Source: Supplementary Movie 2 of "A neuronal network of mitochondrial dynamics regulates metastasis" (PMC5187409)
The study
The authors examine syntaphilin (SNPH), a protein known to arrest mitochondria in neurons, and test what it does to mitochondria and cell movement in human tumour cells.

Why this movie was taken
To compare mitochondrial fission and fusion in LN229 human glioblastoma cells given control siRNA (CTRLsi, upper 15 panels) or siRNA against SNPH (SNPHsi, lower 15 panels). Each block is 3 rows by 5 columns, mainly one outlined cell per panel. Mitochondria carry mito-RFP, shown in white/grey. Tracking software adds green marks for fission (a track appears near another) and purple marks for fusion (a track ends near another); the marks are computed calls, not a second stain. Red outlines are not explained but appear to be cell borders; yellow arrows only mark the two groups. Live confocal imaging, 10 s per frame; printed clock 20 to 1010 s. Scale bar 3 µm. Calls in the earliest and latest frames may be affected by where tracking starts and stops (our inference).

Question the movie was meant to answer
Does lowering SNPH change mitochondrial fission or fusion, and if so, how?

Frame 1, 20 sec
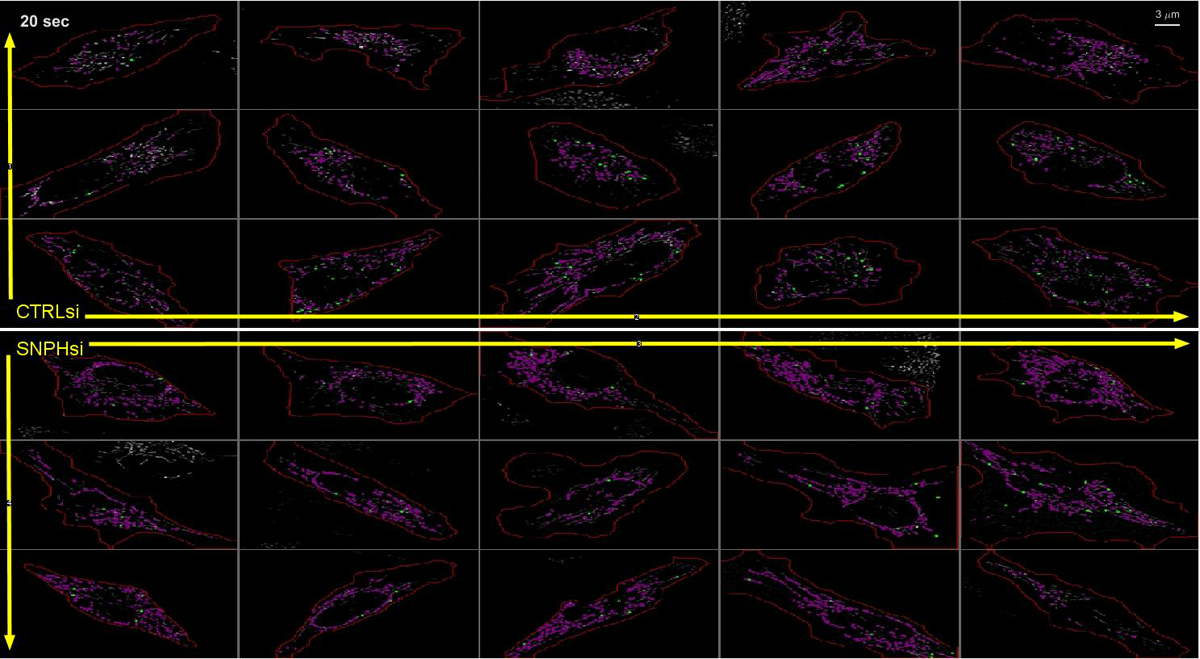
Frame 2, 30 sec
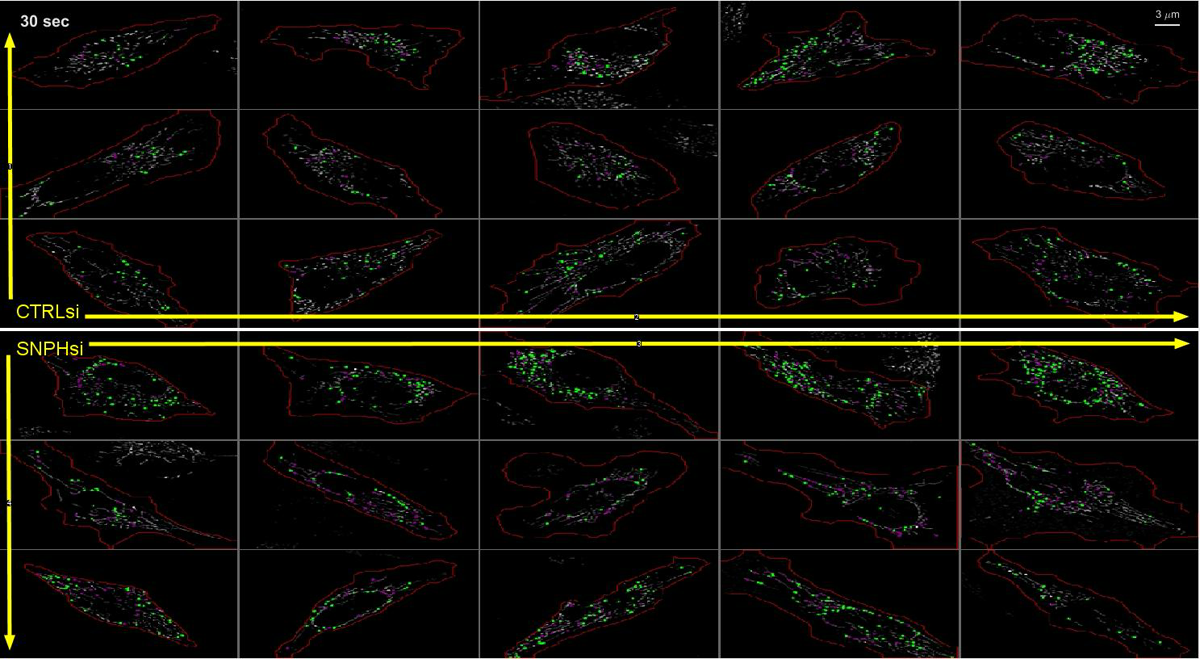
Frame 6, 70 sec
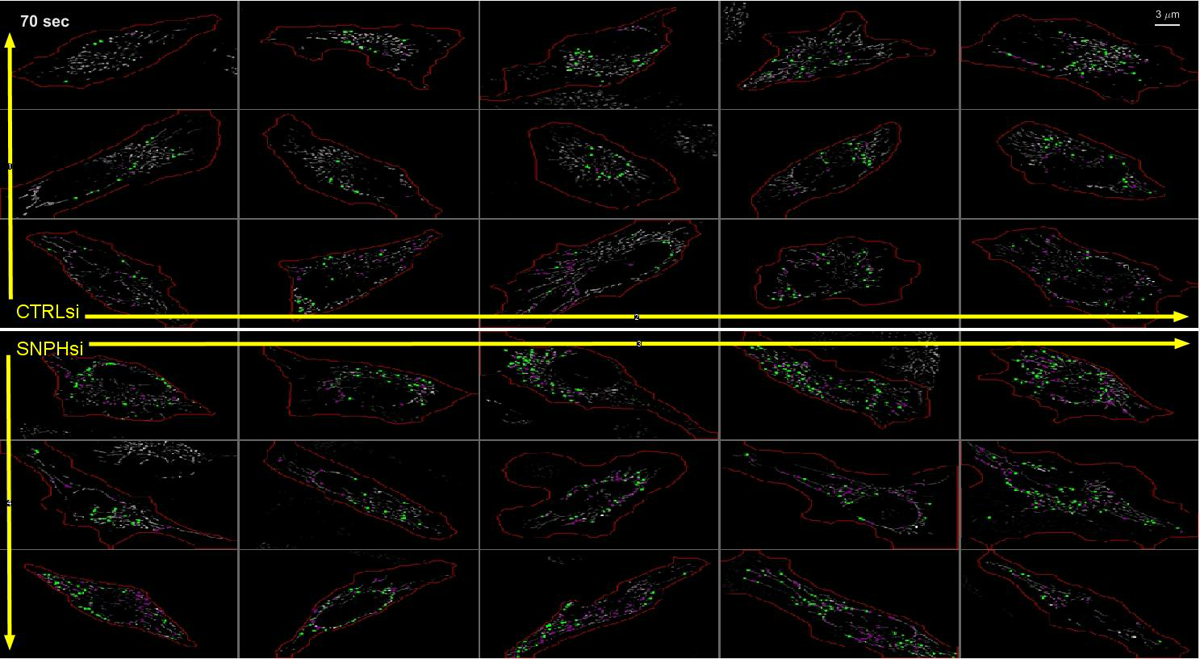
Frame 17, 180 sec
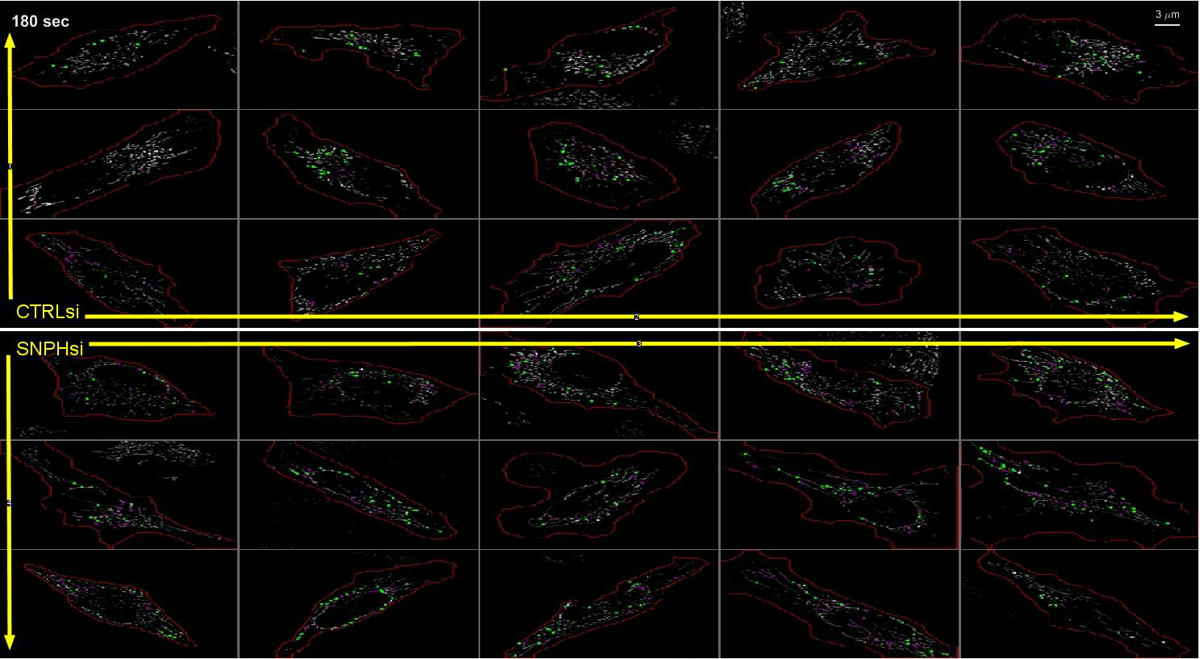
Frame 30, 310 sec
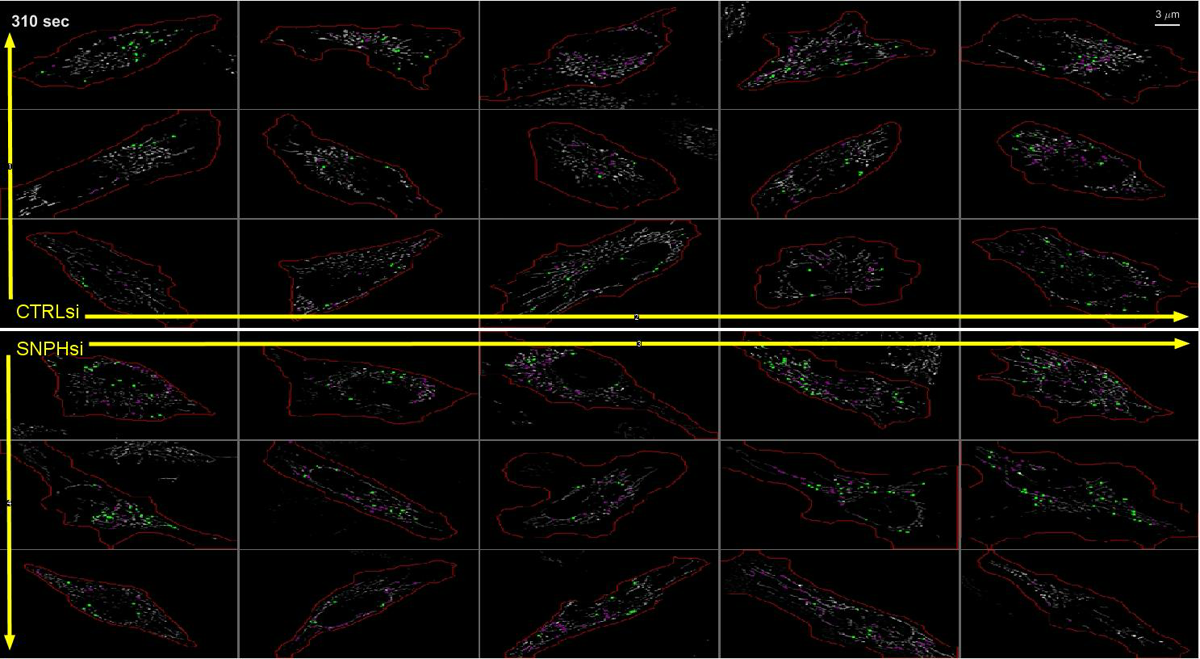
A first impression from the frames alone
The start-up burst itself looks larger in SNPH-depleted cells and may preview each cell's later activity. Seen: at 20 s fusion calls cover nearly all mitochondria in most depleted cells. Several controls (for example row 2 column 1 and row 3 column 4) keep many unmarked rods. At 30 s fission calls are also denser in depleted cells. The depleted cell with few calls at 20 s (row 3, column 5) stays one of the quietest. Inference: the notes treat this burst as a product of tracking start, so its size should not depend on SNPH unless mitochondria in the two groups are tracked differently. Either depleted mitochondria already move or change shape enough to lose tracks within one frame, which would be real motility counted as fission and fusion, or spacing, brightness or settings make them more prone to false calls. The burst could therefore act as a per-cell gauge of false calls, and the 1.6- to 1.8-fold excess may partly be that gauge.

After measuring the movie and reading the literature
Start-up tracking burst is larger without syntaphilin
When the software starts following mitochondria it labels most of them as fusing, almost certainly a software artefact, and 14 of 15 syntaphilin-depleted cells show a larger labelled share than the typical control cell, but the movie cannot tell whether this means their later fusion and fission calls are false.

Two limits come first. The authors' tracker could not be restarted later or run on fixed cells, and my tracker built on their published rules gave no burst. Also, adjusting for the burst turned out not to be specific: ordinary calls in frames 6-15 predict later calls as well and remove the group difference at least as strongly.

What is seen is clear. As tracking begins, fusion marks cover 26,497 pixels, then 2,296 in the next frame. The marked share of mitochondria exceeds the control median in 14 of 15 depleted cells and exceeds every control in 13 of 15. Raw burst area overlaps more: 1.78-fold on average, but only 4 of 15 depleted cells exceed every control. The sparse depleted cell is lowest in both burst share and later rate. One of the reader's control examples, row 3 column 4, is unremarkable.

The burst is almost certainly not fusion. In all 30 cells most marked material is still in place ten seconds later, with medians of 87% and 84% against 10% by chance. Unmarked images in the other movie, one cell per group, show no comparable jump. The likely source is an undocumented boundary step at the first frame where a track can end (inference). Larger and more crowded objects are marked more often, yet a group difference remains at equal size, density and brightness, so why depleted cells are marked more is only partly explained.

Does it preview later activity? Burst area does, within both groups. Burst share does so only weakly (rho 0.46 and 0.51), and the frame-2 fission burst adds nothing. With burst area as covariate the SNPH effect is 1.03-fold (0.87-1.22), or 1.21 (1.04-1.40) without the sparse cell. With burst share it remains 1.36-fold (1.06-1.73). SNPH loss may itself change organelle size, spacing and motion, which the paper's manual tracking supports, so adjustment can remove real biology. Whether any later excess is false is untested.

The source seems to plot the burst without comment: lone bars in Supplementary Fig. 5b near 65 and 118, absent from Fig. 3a, which stops at 14. That identity is inferred. Earlier work already warns that motion mimics events and that neighbours matter, and that dense networks defeat distance-only tracking. What remains is a modest caution for these 30 cells: exclude the start frame and report events per tracked object.

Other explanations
1. Real motility or shape change breaks tracks in the first step. As the cause of the burst: 0.05; Movie 1 shows no start jump. As a contributor to the group difference in burst size: about 0.25. For: mark-free closing frames turn over more in depleted cells (0.645 versus 0.515, p=0.002), and the paper's manual tracking shows faster, more processive mitochondria.

2. More mitochondria alone: 0.1. For: early area 1.24-fold (p=0.07). Against: burst per area still 1.44-fold, blob number 0.97-fold; the paper says mass is unchanged.

3. Crowding or size alone: 0.2. For: both predict marking. Against: group term persists; density and size covariates leave the group effect on burst share (0.13, p=0.001).

4. Brightness or bleaching: 0.1. For: depleted cells dimmer late (83 versus 89, p=0.04) and brightness correlates with late rate in both groups (rho -0.65 and -0.68). Against: brightness does not predict marking per object.

5. A general per-cell activity or size factor makes any early call window predict later calls: likely for the correlation (0.6). For: frames 6-15 predict as well as the burst. Against: frame 2 purple alone does not predict in controls (rho -0.05).

6. Algorithmic green transient: a gap-closing tracker yields decaying birth excess at any start, but the paper describes no gap closing, so this is a demonstration only.

7. Panel-row batch: the burst is larger in 3 of 3 rows and row blocking changes nothing.

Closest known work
Nearest is the source itself, PMC5187409 (opened): it reports the overall excess and appears to plot the burst as an unlabelled outlier. Left as new: the per-cell group difference in the burst and its link to later calls, which is a methods note.

PMC3986258 (opened, passages): warns that motile mitochondria passing each other can be confused with events, requires two-frame persistence, and finds neighbour proximity predicts fusion. Differs: no SNPH and no start burst.

PMC10184899 (opened, passages; MitoTNT): distance-only tracking is poor in dense networks; special first-frame default cost; gap closing. Differs: no per-cell burst gauge.

PMC13039215 (opened, passages): low SNPH promotes mitochondrial fission in colorectal cancer cells; no event tracking of this kind seen.

PMC3359327 (not opened; title and opening only): fission/fusion event counting in HeLa and MEF.

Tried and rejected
Gauge as proof of false calls: rejected, because an ordinary early window does the same. Leave-one-out of the burst-adjusted SNPH effect: total 0.99-1.21, fusion 1.11-1.35, fission 0.93-1.13; p<0.05 in 1, 1 and 0 of 30 runs, r3c5 most influential. Logit share as covariate gives 1.13 (0.85-1.50), linear share 1.36 (1.06-1.73), so the answer depends on scale. Rates sharing a denominator gave inflated rho 0.95-0.98. Frame-1 object counts are unusable because marks merge. Time shuffling Movie 1 raised deaths from about 0.2 to 0.47 per spot, so the tracker responds to lost correspondence. The movie's green area declines from the start while Fig. 3a fission looks flat; unresolved.

